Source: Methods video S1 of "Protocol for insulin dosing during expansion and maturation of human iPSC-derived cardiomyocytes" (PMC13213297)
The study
The authors give a step-by-step protocol for turning human induced pluripotent stem cells (hiPSCs) into cardiomyocytes (hiPSC-CMs) in a dish by timed switching of Wnt/β-catenin signalling (CHIR99021 from day 0, Wnt-C59 from day 3), and for then steering the cells with different insulin doses.

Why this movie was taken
It is the reference example of a culture at the end of the differentiation step (about 9 days; exact day not stated), before any purification or replating. Users compare their own wells with it; the protocol judges a differentiation by morphology and by the share of the area that contracts. The movie is a single transmitted-light view, in a round field with black surround; no fluorescent marker is described. The cell line is not stated for this movie (the paper uses SCVI-111, SCVI-114 and SCVI-273). Frame interval, playback speed, magnification and scale are not given, and no clock or scale bar is visible.

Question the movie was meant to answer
What does the culture look like at the end of differentiation, and does any part of it contract and, if so, where and how much?

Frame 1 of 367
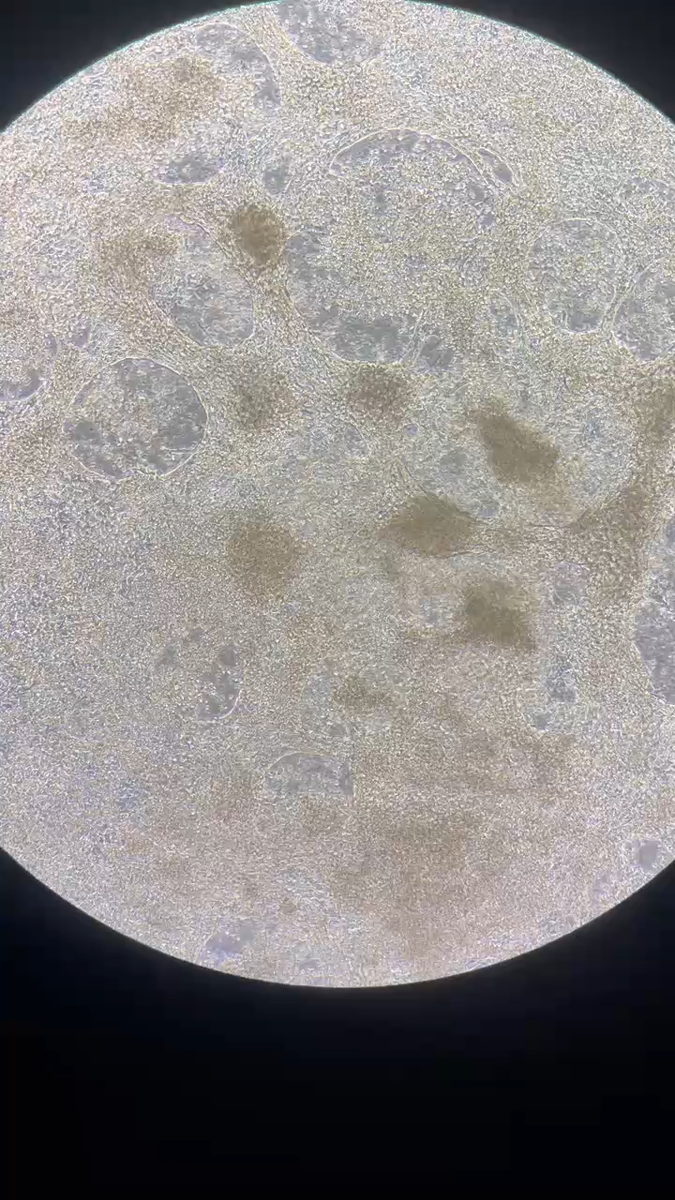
This culture is a sheet of cells that began as pluripotent stem cells and was pushed toward heart muscle. CHIR99021 switches on Wnt/β-catenin signalling, which drives cells into mesoderm; Wnt-C59 then blocks Wnt secretion, which lets that mesoderm take a cardiac fate. In cardiomyocytes made this way, spontaneous depolarisation lets calcium in, triggers further release from the sarcoplasmic reticulum and makes the sarcomeres shorten, while gap junctions pass the excitation on to neighbours. The movie asks whether such beating has emerged here, and over how much of the sheet.

The cells have survived and packed into a nearly confluent, grainy layer, but an uneven one. In the upper and middle field they have piled into dense mounds that block more light, several joined by thick bands of tissue. Between these lie rounded, sharply rimmed patches where the layer is thin and sparse, probably where cells pulled back toward the thicker tissue or were lost; fluid-filled blisters are another possibility. The lower field is more continuous, with diffuse thickening and a few thin patches whose rims are less distinct.

Mounds and bands often contain cardiomyocytes in such cultures, but without a marker their identity is a guess, since non-cardiac cells also pile up. A single frame cannot show contraction.

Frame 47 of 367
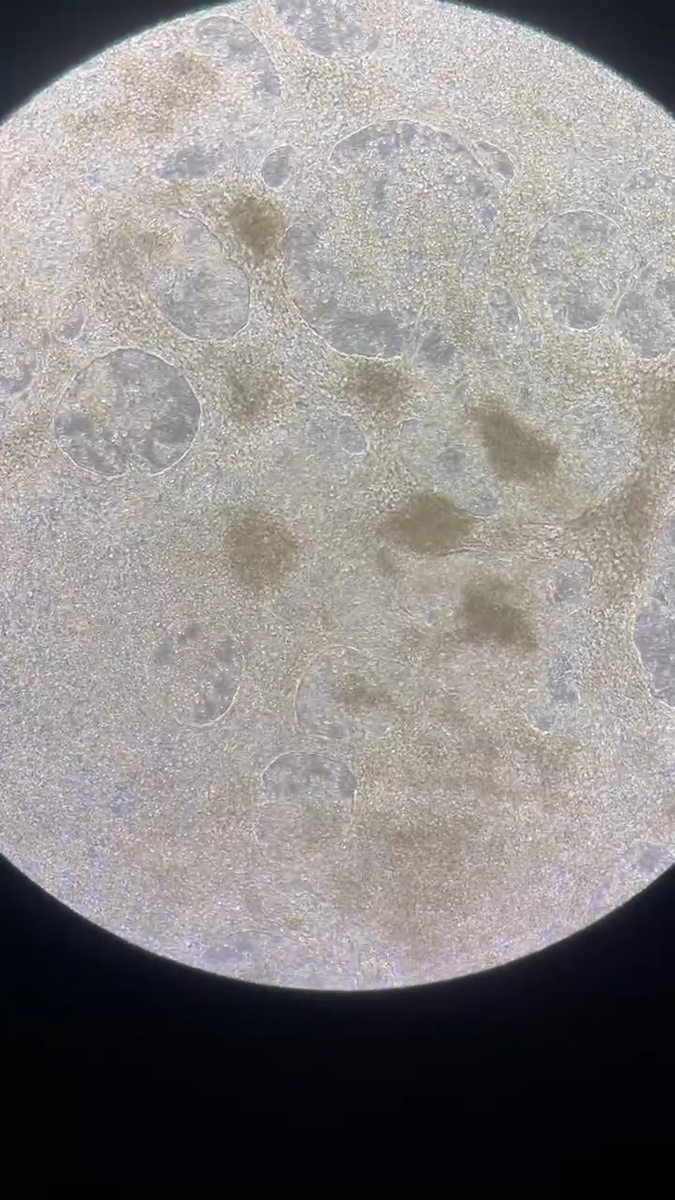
The sheet contracts once and returns to rest, so beating cardiomyocytes are probably already present. The shortening is a travelling one. It peaks near frame 18 in the tissue beyond the topmost dark mound, near frame 22 around the large thin patch on the flank, near frame 25 at the isolated mound, and about three frames later in the tissue past it. Each region is drawn toward the tissue that shortened just before it, then recoils, and all are back by about frame 40. The flank patch shifts by rather less than a tenth of its width and flattens as the shortening passes.

A staggered start along a continuous sheet fits excitation handed from cell to cell through gap junctions, although tissue can also be tugged by a neighbour before it fires. The two outer dense mounds on the opposite side barely move, while the one nearest the centre is carried with its surroundings. Focus and view also drift, but slowly, and a drift would not visit regions in turn and reverse.

The mounds and bands keep their arrangement, with no sign of lasting remodelling. One beat gives no rhythm, and passive pulling hides how much of the area is active.

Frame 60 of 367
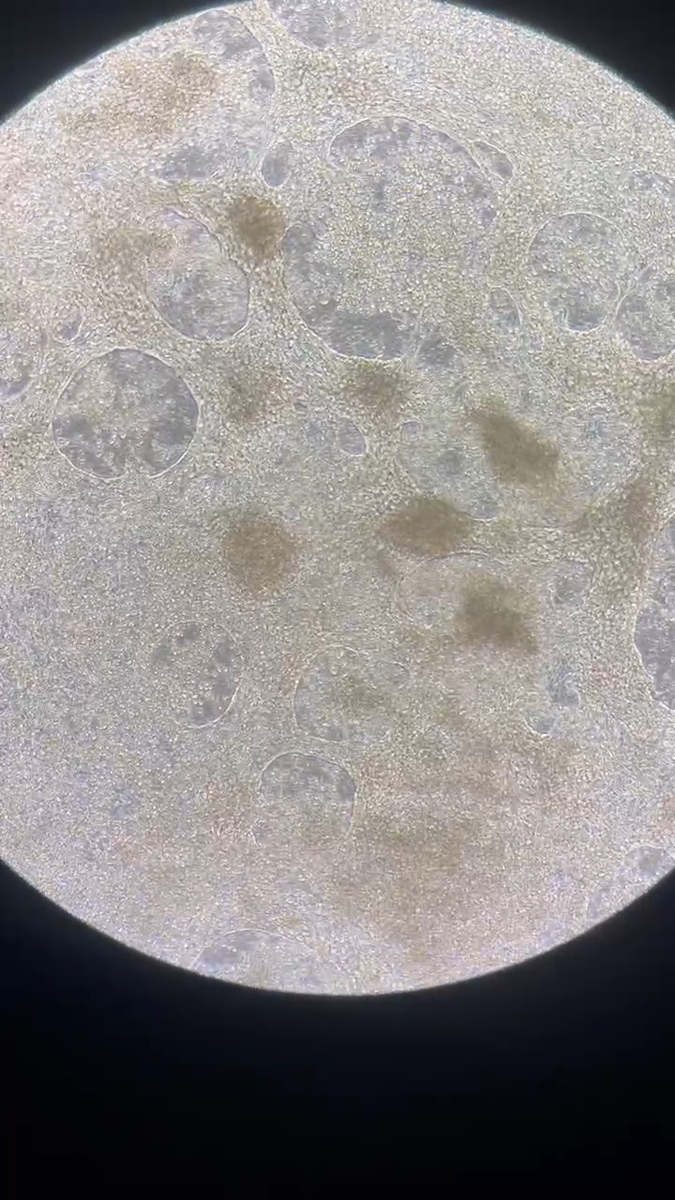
The sheet rests for most of this interval, then begins its next beat at one end. Tissue around the flank patch, the isolated mound and the lower thickened zone makes no shortening of its own until the last frames. Between frames 58 and 60 the tissue beyond the topmost dark mound is drawn quickly toward the nearby field edge, and the band and thin-patch rims there shift with it. This is the region that shortened first before, so the beat probably enters the sheet from there again. The flank patch has so far only started to lengthen slightly, as expected if its far rim is being pulled by tissue that is already active while its near tissue is not.

A long quiet phase followed by a sudden local start fits cardiomyocytes resting in diastole until a pacemaking group fires. That group may lie at this end of the field or beyond it, which the frames cannot show.

The whole view also slides slowly, which accounts for most of the small displacement elsewhere. Grain sharpens and rims appear around thin patches in the lower tissue, most likely as focus improves, so these patches were probably there all along.

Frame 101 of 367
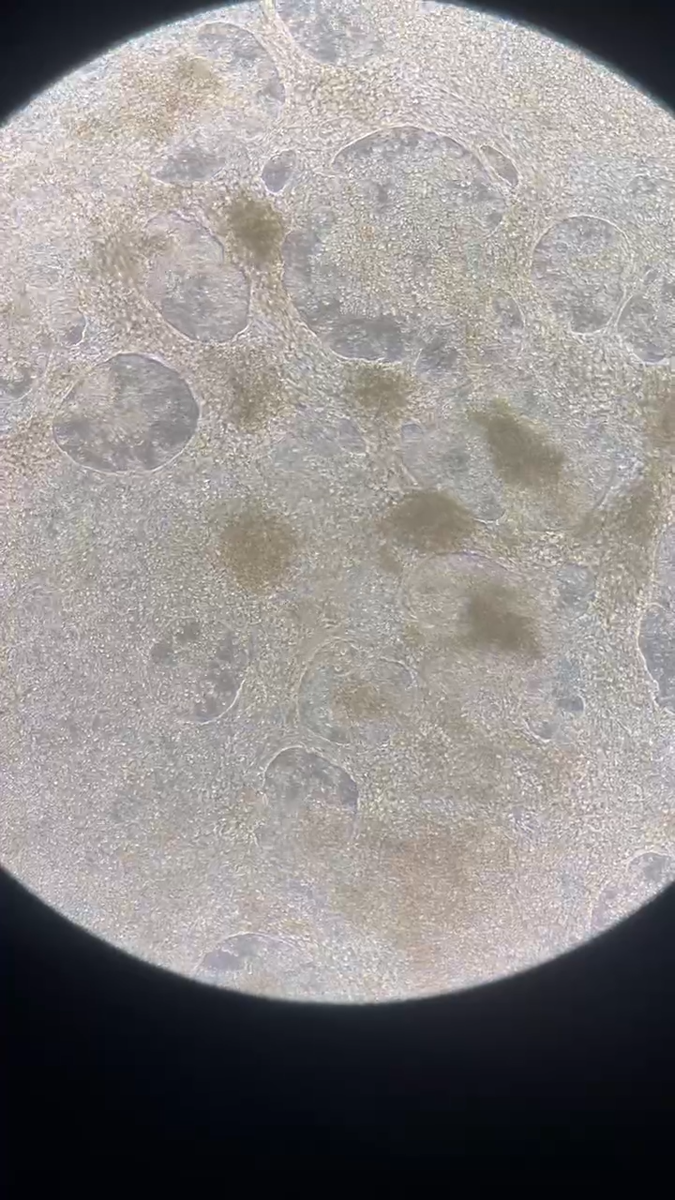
The sheet completes one beat and is in the middle of another, so contraction recurs and relaxation is plainly seen. Shortening peaks beyond the topmost dark mound at frame 60, around the flank patch near 64, at the isolated mound near 66 and at the patch beside the lower thickened tissue near 70; all then recoil and rest. The same order repeats from about frame 91, reaching the flank near 96, the isolated mound near 98 and the lower patch near 102.

The regions are therefore in different phases now. Tissue beyond the topmost mound has already recoiled, the flank patch is at its flattest, and the lower patch is still being drawn toward the mounds. Opposite movements in different parts of the sheet are what a passing wave of contraction gives, and no slide of the view could produce them.

The flank patch shows the wave crossing it. It first lengthens by about 8%, because tissue on its far side shortens while its near side is still relaxed, and a few frames later flattens to about 7% below its resting height as the near side follows. The patch itself is probably a passive gap. The dense outer mounds opposite barely move. The two beats here are about 32 frames apart, against 42 for the pair before.

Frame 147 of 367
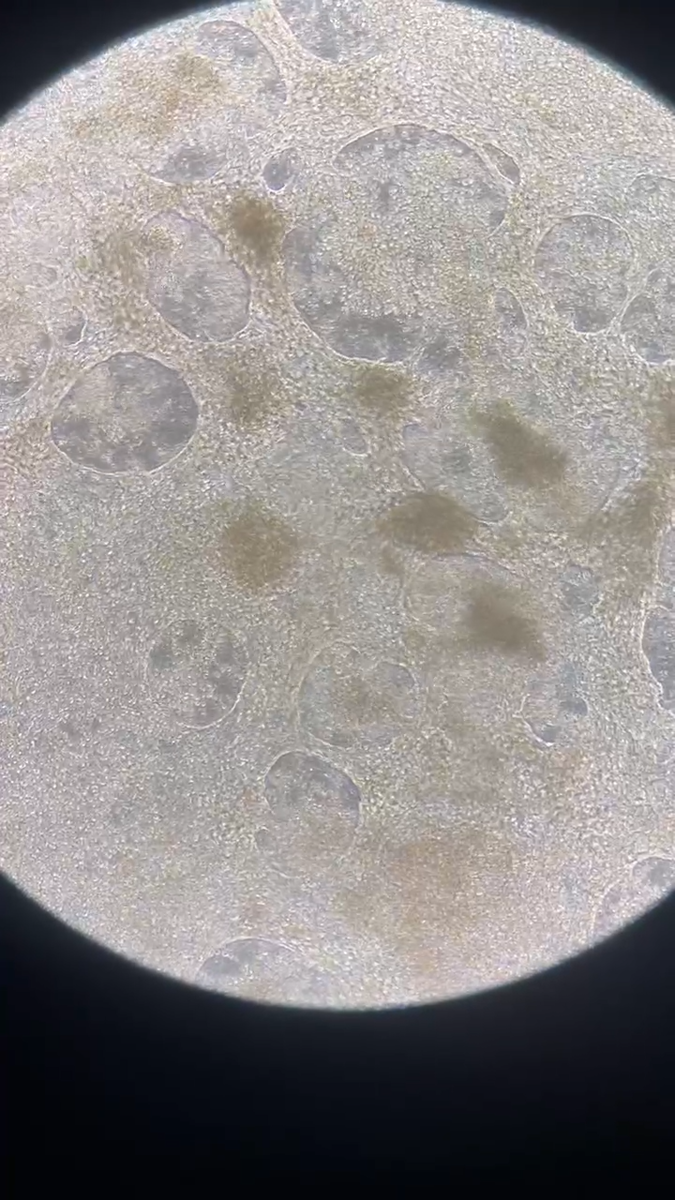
The contracted tissue relaxes, stays at rest for a long pause, and then a new beat crosses most of the sheet. The recoil finishes in the same order as the shortening: the flank patch reopens, then the isolated mound swings back, then the patch beside the lower thickened tissue, until all are at rest. Nothing shortens again until about frame 137. The next wave then peaks beyond the topmost dark mound near 139, at the flank near 143 and at the isolated mound near 145.

Now the flank patch, which was stretched by about 8% at frame 141, is again almost fully flattened, and the lower patch is close to its own peak while the first region is already recoiling.

Release, pause and renewed shortening fit cardiomyocytes clearing calcium from the cytosol, resting, then being fired again, while elastic neighbours recoil. The 47 frames between the last two beats at the flank make this the longest gap so far. A slower pacemaker would explain it, as would one excitation that failed before reaching this field; no partial shortening appears inside the pause to support the second. The small drift in view cannot explain the ordered motion. The rate remains unknown without a time scale.

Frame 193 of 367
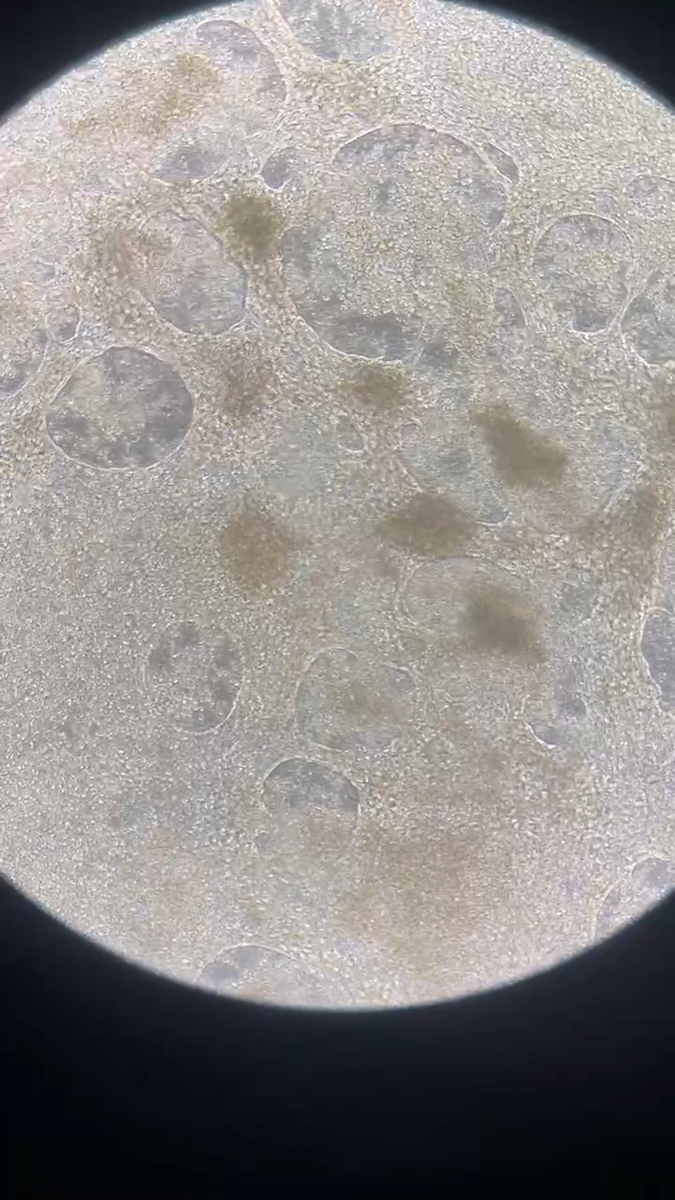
The sheet beats faster, completing one further cycle after the beat it was relaxing from and reaching deep into the next. Shortening peaks at the flank near frames 167 and 191, each 24 frames after the one before. The regions take part in sequence rather than in step: tissue beyond the topmost dark mound leads by about four to six frames, the isolated mound follows the flank by about two, and the patch beside the lower thickened tissue by about seven. Now the isolated mound is fully drawn in, the flank patch is still flattening and the lower patch has yet to peak.

A small notch in the near rim of the flank patch is open at rest, remains while the patch is first stretched, and closes only as the patch flattens. It therefore probably reflects shortening of the tissue along that rim.

Such a repeated order makes coupled cardiomyocytes driven from one end the best explanation. In other work hiPSC-CMs often fire spontaneously because they carry little inward-rectifier current (PMC4315032), though this is not true of every line or culture format (PMC5918194). The pause before this run was real and about twice the present spacing, so a skipped or blocked beat is possible but was not seen. The two outer dense mounds opposite again barely move.

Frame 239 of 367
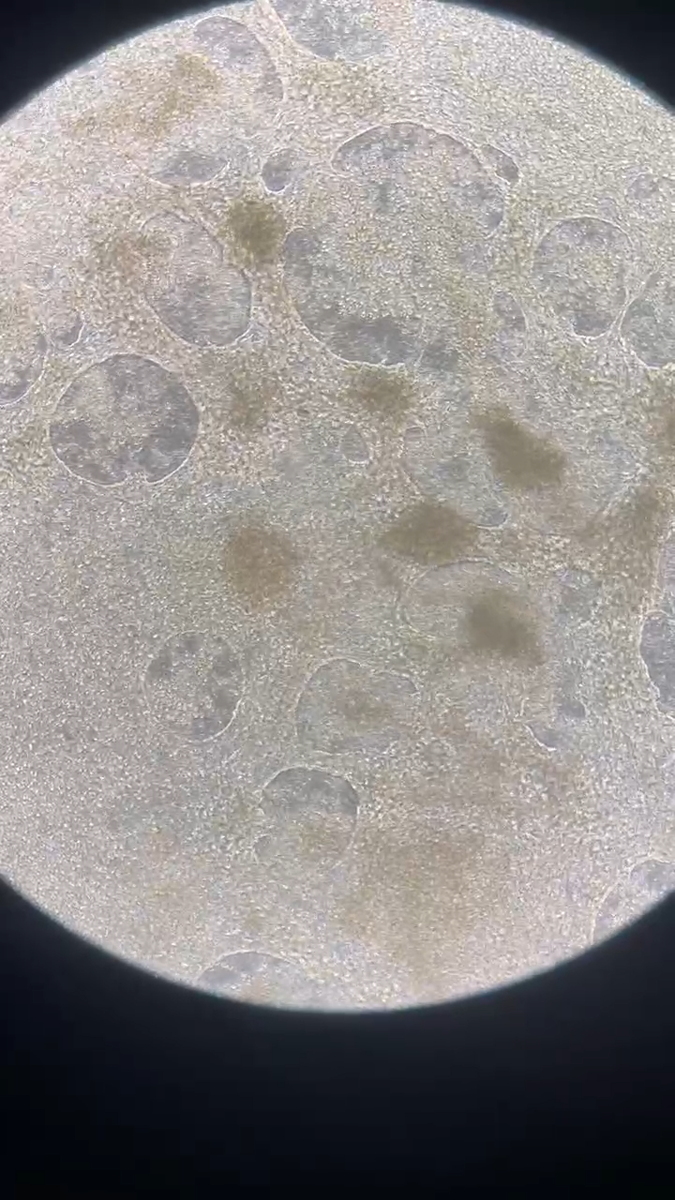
The sheet finishes one beat, makes another and then rests. The flank patch is at its flattest near frame 197 and has reopened by about 208. The next wave starts beyond the topmost dark mound near 210 and peaks at the flank near 215, the isolated mound near 218 and the patch beside the lower thickened tissue near 222. Tissue nearer the outer edge below follows at about 224, so the wave needs roughly fourteen frames to cross the field. The flank and centre are at rest again by the end.

The thin patch toward the topmost mound shortens by about a tenth just before the flank patch flattens, then on recoil briefly overshoots its resting length. The overshoot comes while tissue further along is still contracting, which probably stretches it. The notch in the flank patch's near rim closes with each flattening and returns with reopening, as expected if tissue shortening along the rim smooths a fold that reappears when slack.

This beat again came 24 frames after the last. At that spacing the flank should be contracted now, yet it is still relaxed, so the interval is lengthening. The two outer dense mounds on the opposite side hardly move, while the one nearest the centre is carried along.

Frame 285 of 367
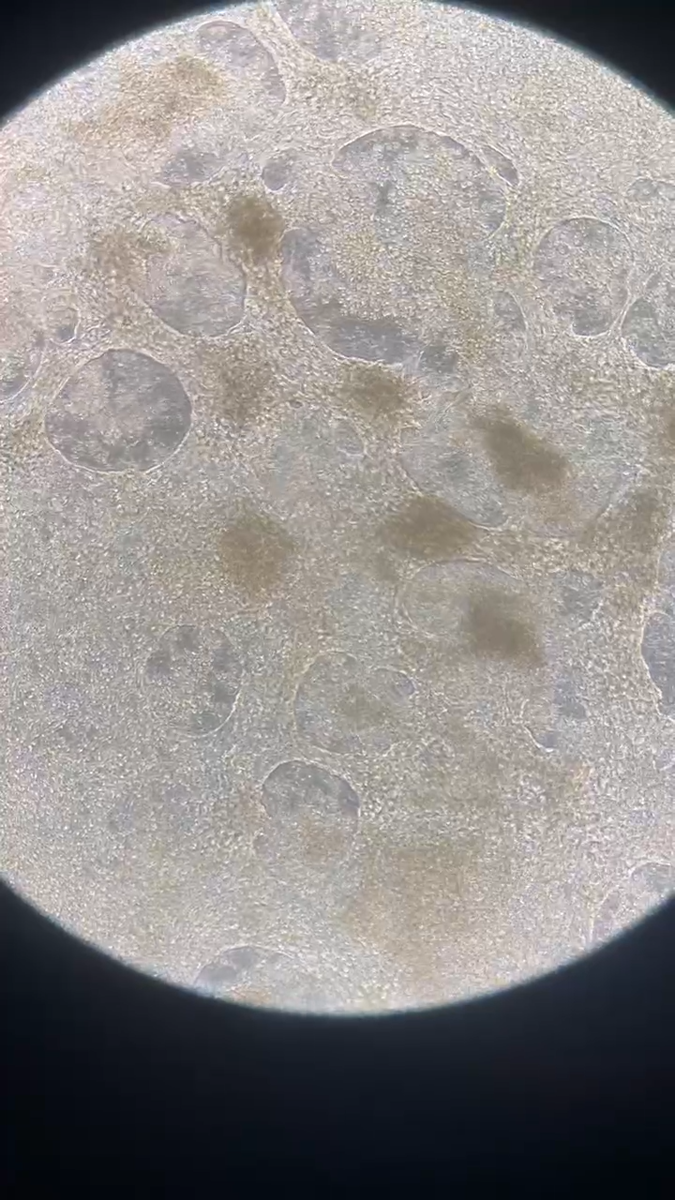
The sheet beats once, rests and is part-way through the next beat. The wave starts beyond the topmost dark mound near frame 242 and peaks at the flank near 246, the isolated mound near 249 and the patch beside the lower thickened tissue near 253.

The flank patch and the thin patch toward the topmost mound are out of phase because the wave reaches them in turn. Near frame 245 the neighbour is shortening while the flank patch is stretched by about 8% toward it. By about frame 252 the flank patch is flattened to about 7% below rest, with its notch closed, and the neighbour has reopened. Everything then rests from about frame 265 until the same sequence begins again near 279. Now the neighbour is near its shortest, the flank patch is on its way from stretched to flat, and the isolated mound is still being drawn in.

Active tissue tugging on tissue that has not yet fired, followed by that tissue's own shortening, would give this stretch-then-flatten pattern; elastic recoil may add to it. The outer dense mounds opposite again barely move.

The beats at the flank are now 31 and then 37 frames apart, against 24 earlier, so the pacemaker is slowing or firing unevenly.

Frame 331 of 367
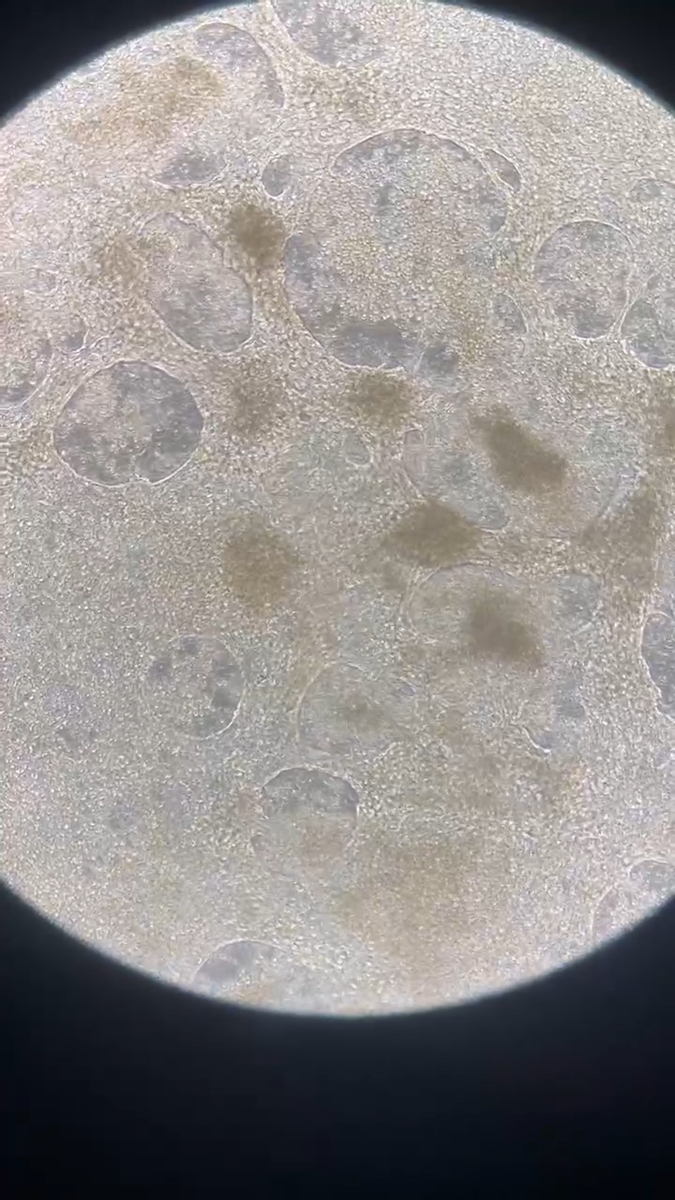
The sheet finishes one beat, rests and carries another almost to its end. The isolated mound, then the patch beside the lower thickened tissue, are first drawn in a little further, peaking near frames 286 and 289, before recoiling. All is at rest from about frame 302 to 315. The next wave peaks beyond the topmost dark mound near 318, at the flank near 322, the isolated mound near 324, the lower patch near 327 and the outer tissue below near 329.

Now the thin patch toward the topmost mound has recoiled past its resting length, the flank patch is only beginning to reopen from its flattest point, and the isolated mound and lower patch are about half-way back. Contraction and recoil thus both sweep the sheet in the same direction, with the same delays as in the previous beats. Such a fixed order points to conduction from one side through coupled cells, although later regions are also pulled before they shorten, so mechanical delay cannot be separated from electrical delay here.

This beat follows the last by 39 frames, after a gap of 37, so the rhythm is slower than the earlier 24-frame run but fairly steady for the moment. The outer dense mounds opposite again barely move.

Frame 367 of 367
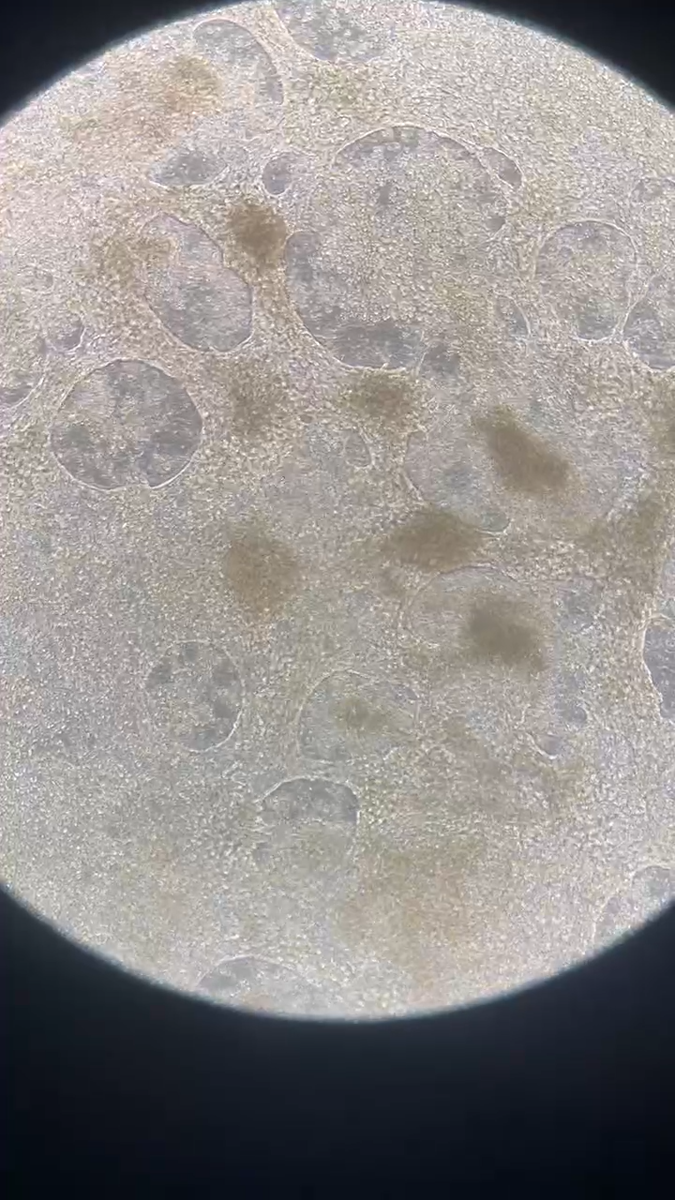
The sheet completes one more beat and ends the movie close to rest. The flank patch first regains its full height. The wave then peaks beyond the topmost dark mound near frame 346, at the flank near 352, the isolated mound near 353, the patch beside the lower thickened tissue near 358 and the outer tissue below near 359. The flank patch is stretched near 350 and flattest near 357. At frame 361 the first tissue has recoiled but the lower patch is only half-way back, and the outer tissue follows at about 364. By the last frame the flank patch has almost reopened and its notch has returned.

This beat follows the last by 30 frames, after gaps of 37 and 39. The route and delays stay the same while the interval changes, so the uneven step is more likely in the pacemaking cells, or in how their impulse leaves them, than in conduction across this sheet.

By day 9 or so, then, the culture very probably contains coupled, contracting cardiomyocytes that carry a wave from beyond the topmost mound through the flank and centre to the lower tissue. The outer dense mounds and much of the large upper thin area stay nearly still. Dragging of passive cells leaves the contractile share approximate, and the missing time scale leaves the rate unknown.

